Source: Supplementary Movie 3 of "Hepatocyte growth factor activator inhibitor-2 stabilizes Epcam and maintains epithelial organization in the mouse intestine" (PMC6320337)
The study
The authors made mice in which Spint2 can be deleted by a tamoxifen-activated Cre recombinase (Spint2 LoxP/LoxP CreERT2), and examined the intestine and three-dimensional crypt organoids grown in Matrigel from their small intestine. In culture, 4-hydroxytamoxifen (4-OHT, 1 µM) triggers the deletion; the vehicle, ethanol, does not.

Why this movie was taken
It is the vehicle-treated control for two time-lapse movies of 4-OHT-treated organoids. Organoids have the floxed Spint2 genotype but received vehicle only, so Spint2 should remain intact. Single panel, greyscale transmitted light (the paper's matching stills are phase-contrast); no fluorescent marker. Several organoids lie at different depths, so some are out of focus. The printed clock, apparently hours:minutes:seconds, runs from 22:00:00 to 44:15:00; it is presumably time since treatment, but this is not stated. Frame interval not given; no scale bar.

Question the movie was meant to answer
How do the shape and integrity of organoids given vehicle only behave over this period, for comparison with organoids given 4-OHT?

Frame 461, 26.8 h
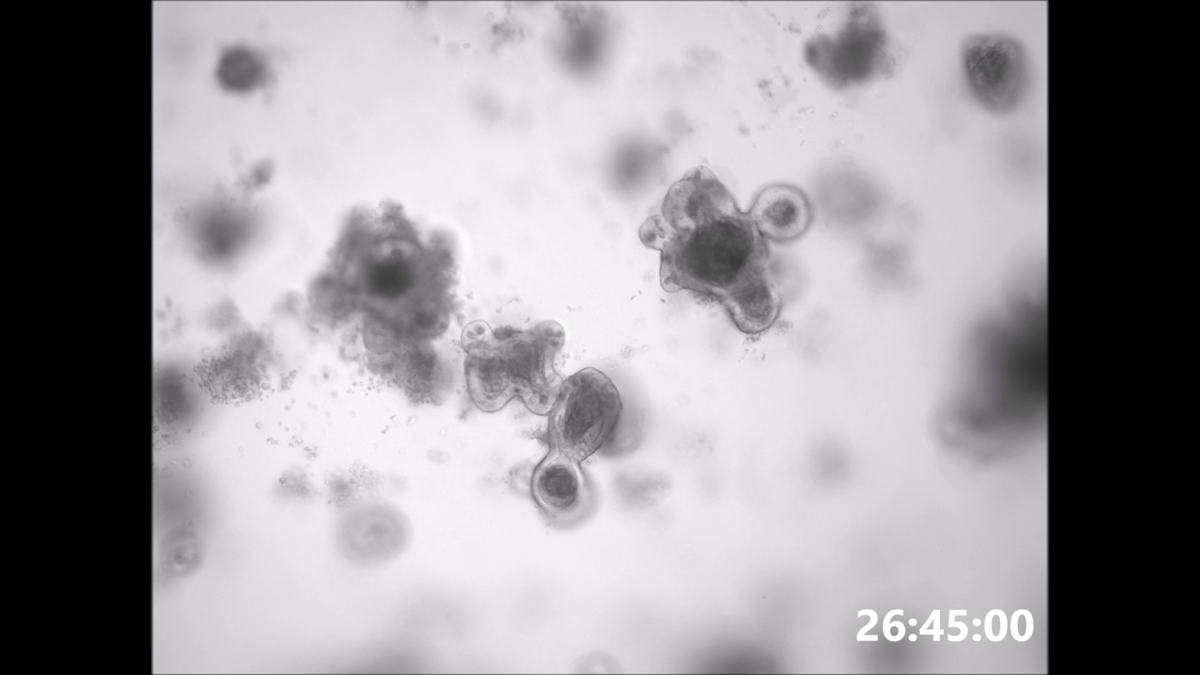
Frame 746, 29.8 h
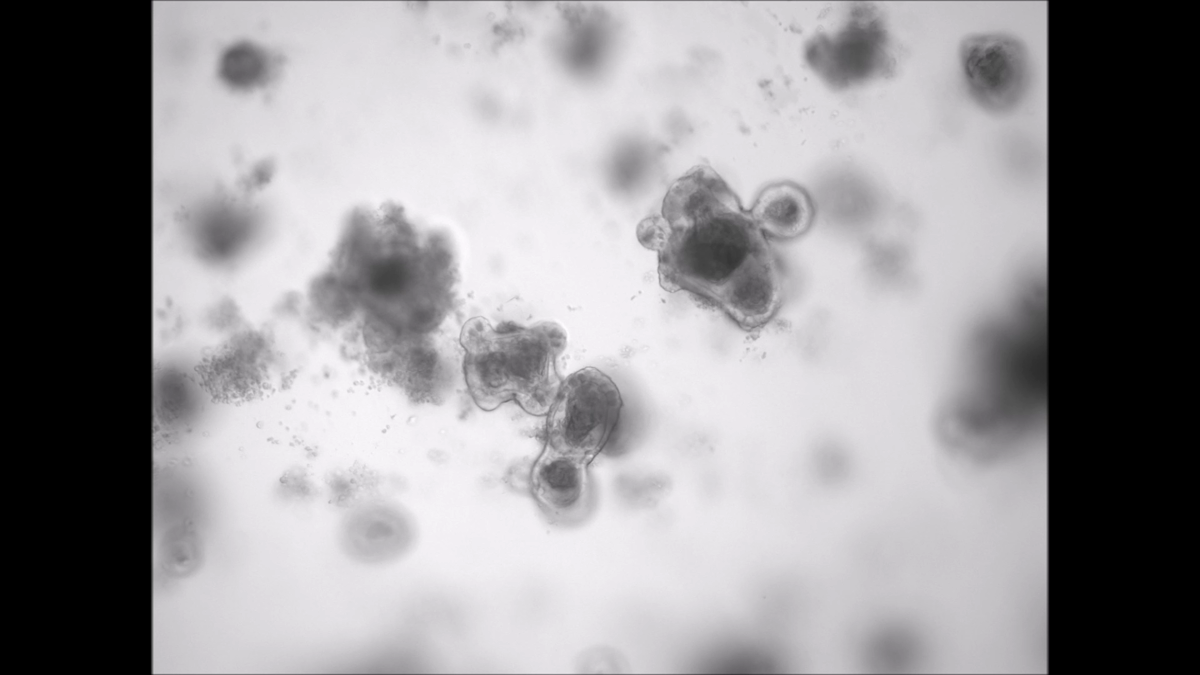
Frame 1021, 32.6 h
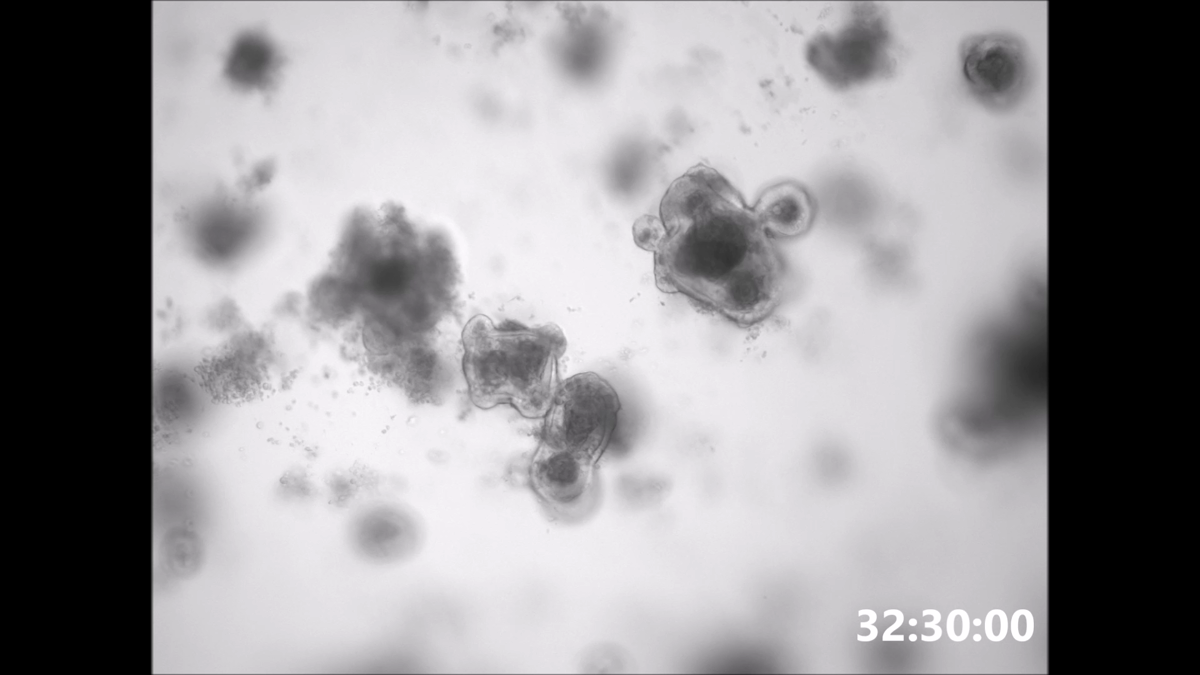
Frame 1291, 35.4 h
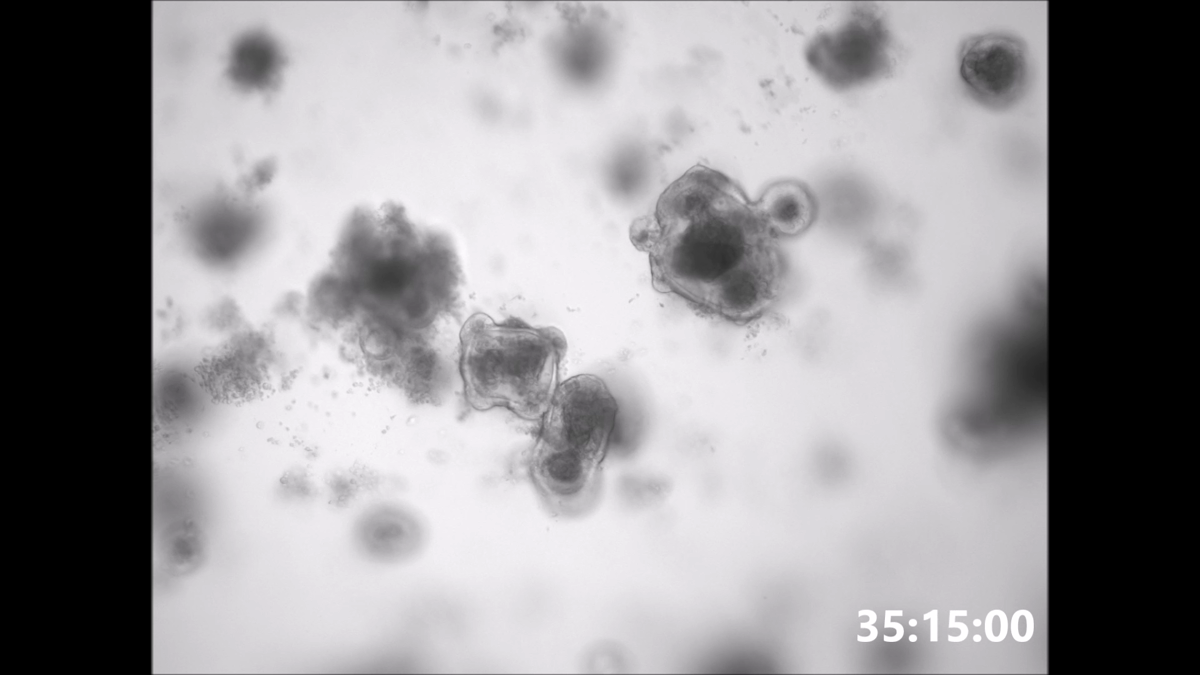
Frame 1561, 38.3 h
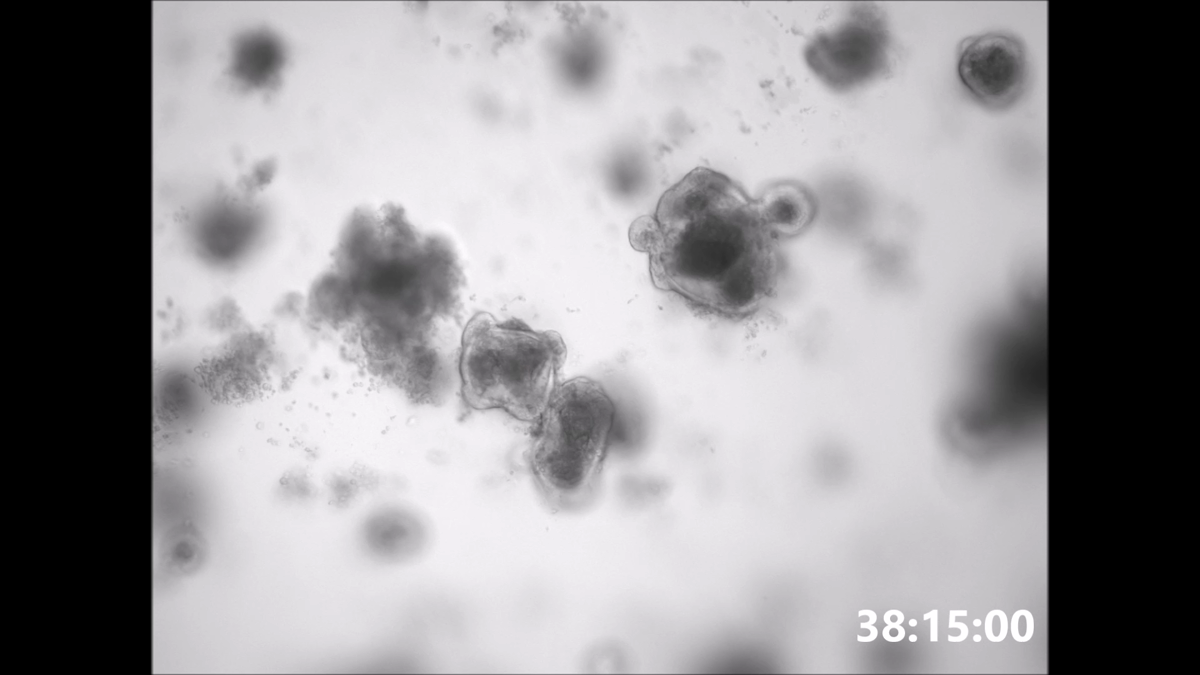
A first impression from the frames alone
A vehicle-treated organoid resorbs a mature-looking bud in two steps: the neck opens first, then the axis shortens. Seen: at 22-24 h the bud is round and joined by a narrow neck. The neck broadens from about 26.8 h while overall length hardly changes. Only after about 30 h do the two ends approach, and by about 38 h bud and body form one oval with no visible rupture. Established: mature crypts are usually held closed by regional actomyosin tension and a wedge-shaped, Paneth-cell-rich epithelium. Inference: tension at the neck may fall before the sheet contracts as a whole, so crypt loss would be an ordered process and not simple inflation. It occurs without planned Spint2 deletion, so bud loss is not specific to the knockout. Tilting in depth could mimic part of the shortening.

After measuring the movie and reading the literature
Control gut organoid loses bud, neck widening first
In one miniature gut in the control movie, a side bud merges back into the body over about 12 hours, its narrow neck widening hours before the whole structure shortens; two neighbours also flatten a bud or lobe, although other buds in the field persist.

What cannot be tested comes first. The reader's mechanism, tension falling at the neck, needs a myosin or tension signal, lumen volume and depth. This single-plane movie has none.

What is seen: Supplementary Movie 3 is the vehicle control, described as intact. Its organoids show no obvious rupture where in focus, but they do not keep their shape. The clearest one starts as a body and a round bud joined by a narrow neck and ends as one oval.

In that organoid the reported order is largely right. The neck is 26 px wide at 22 h, 39 at 28 h, 46 at 29.5 h and 61 at 32.5 h. Meanwhile length goes from about 142 to 146 px by 29.5 h, and only then falls, to about 125 px by 37 h. The blurred outer rim shows the same timing. Debris is static within 0.4 px. The neck leads by about 2.5-3.5 h at half-change.

"Two steps" is too strong. About half the widening happens during shortening, widening begins by about 25 h, and luminal content moves bodyward from the first phase. A dumbbell rounding up passively would also open its neck first. Guided area rises about 25% before shortening, so swelling is not excluded. Tilt may add to shortening.

The clear lead is 1 of 3 in-focus budded control organoids. In the right-hand organoid a bud is absorbed with neck and tip overlapping in time; in the middle one the cleft between lobes shallows from about 30 to 7 px by 31 h. Against generality, the right-hand organoid's other bud remains necked to at least 37 h, and the vehicle organoid in Fig. 5a keeps its buds to 36 h.

In both 4-OHT movies some buds or waists are also lost, with shedding or collapse; one organoid loses its waist without evident shortening. So, in these three movies, bud loss alone does not separate control from knockout; disintegration does. The cause in the control is untested: culture or filming stress is plausible, and the ROCK inhibitor Y-27632 is in the seeding medium, with its presence during filming unstated.

The nearest paper I opened, PMC11999871, reports that blebbistatin opens budded crypts and inflation alone does not. What is left as new is one clear slow case with vehicle only. I call it a new case of a known kind, of modest interest, mainly a caution about the control. Figs 5, 7 and 9 were opened; Fig. 8 was not, and it could contain organoid images.

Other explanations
1) Lumen swelling opens the neck, then rounding (about 0.35, not exclusive). For: area and bud width rise first. Against: body width rises only 62 to 67 px in that interval; budded crypts resist inflation in PMC11999871.
2) Tilting or sinking in depth (about 0.2 as sole cause; likely contributes to shortening). For: the blurred rim suggests an oblique bud; focus drops late. Against: tilt foreshortens length but does not easily widen a neck 2.6-fold; rim and in-focus base both retract. No z-stack, so not closed.
3) Culture or imaging stress as upstream trigger (about 0.5). For: 3 of 3 examined organoids flatten a bud or lobe and lumens darken, while the paper's vehicle organoid in Fig. 5a keeps necked buds at 36 h. Against: one bud in the field persists. Untested.
4) ROCK inhibitor Y-27632 lowering myosin activity (about 0.15): listed in the seeding medium; presence during filming not stated.
5) Vehicle toxicity or unplanned CreER activity (about 0.1). Against: vehicle Epcam looks largely uncleaved in Fig. 7a and there is no 4-OHT-like shedding. This organoid's genotype is untested.
6) Drift, splicing or display artefact (<0.03): checks.

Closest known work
Nearest: PMC11999871 (opened by passages): mouse intestinal organoids, bulged and budded crypts, measured degree of crypt opening; blebbistatin opens budded crypts, lumen inflation alone does not. Same: a budded crypt reopens. Different: drug-induced, 3D, with a myosin reporter. Left as new: one clear case without a contractility drug known to be present (Y-27632 status unknown), slow, with neck width leading axis length; I did not find that order in the passages read.
PMC12164025 (opened by passages): commentary on that model; irreversible budding and 20-30 min snap-through transitions, against about 12 h here.
PMC6320337 (source, read in passages): calls vehicle organoids intact.
PMC6514079 (search listing only): ROCK activity, migration and fusion in chick intestinal organoids; not bud loss within an organoid.
The earlier study cited as ref. 22 in PMC11999871 was not found and not read.

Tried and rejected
Automatic minimum-neck search over s=100-134 failed after about 28 h by jumping to the bud edge; replaced by fixed-level widths and a guided contour, whose end points are interpolated from manual guides. The fixed-level edge at s=112-120 slips a few px near 34-37 h. First halo trace jumped between edges; redone in a restricted window. The central base trace locked onto luminal content and is not used as length. In the right organoid only the left neck edge was traced (-14 to -24 by 29 h, -35 by 35 h) and the tip trace (125 to 119 at 30 h, 111 at 31 h, 95 at 39 h) jumps near 30-31 h; in the images the tip already retracts by 27-29 h, so its lead is not relied on. The middle organoid's cleft trace is limited to fixed columns and is invalid after about 31 h. 4-OHT movies inspected only.

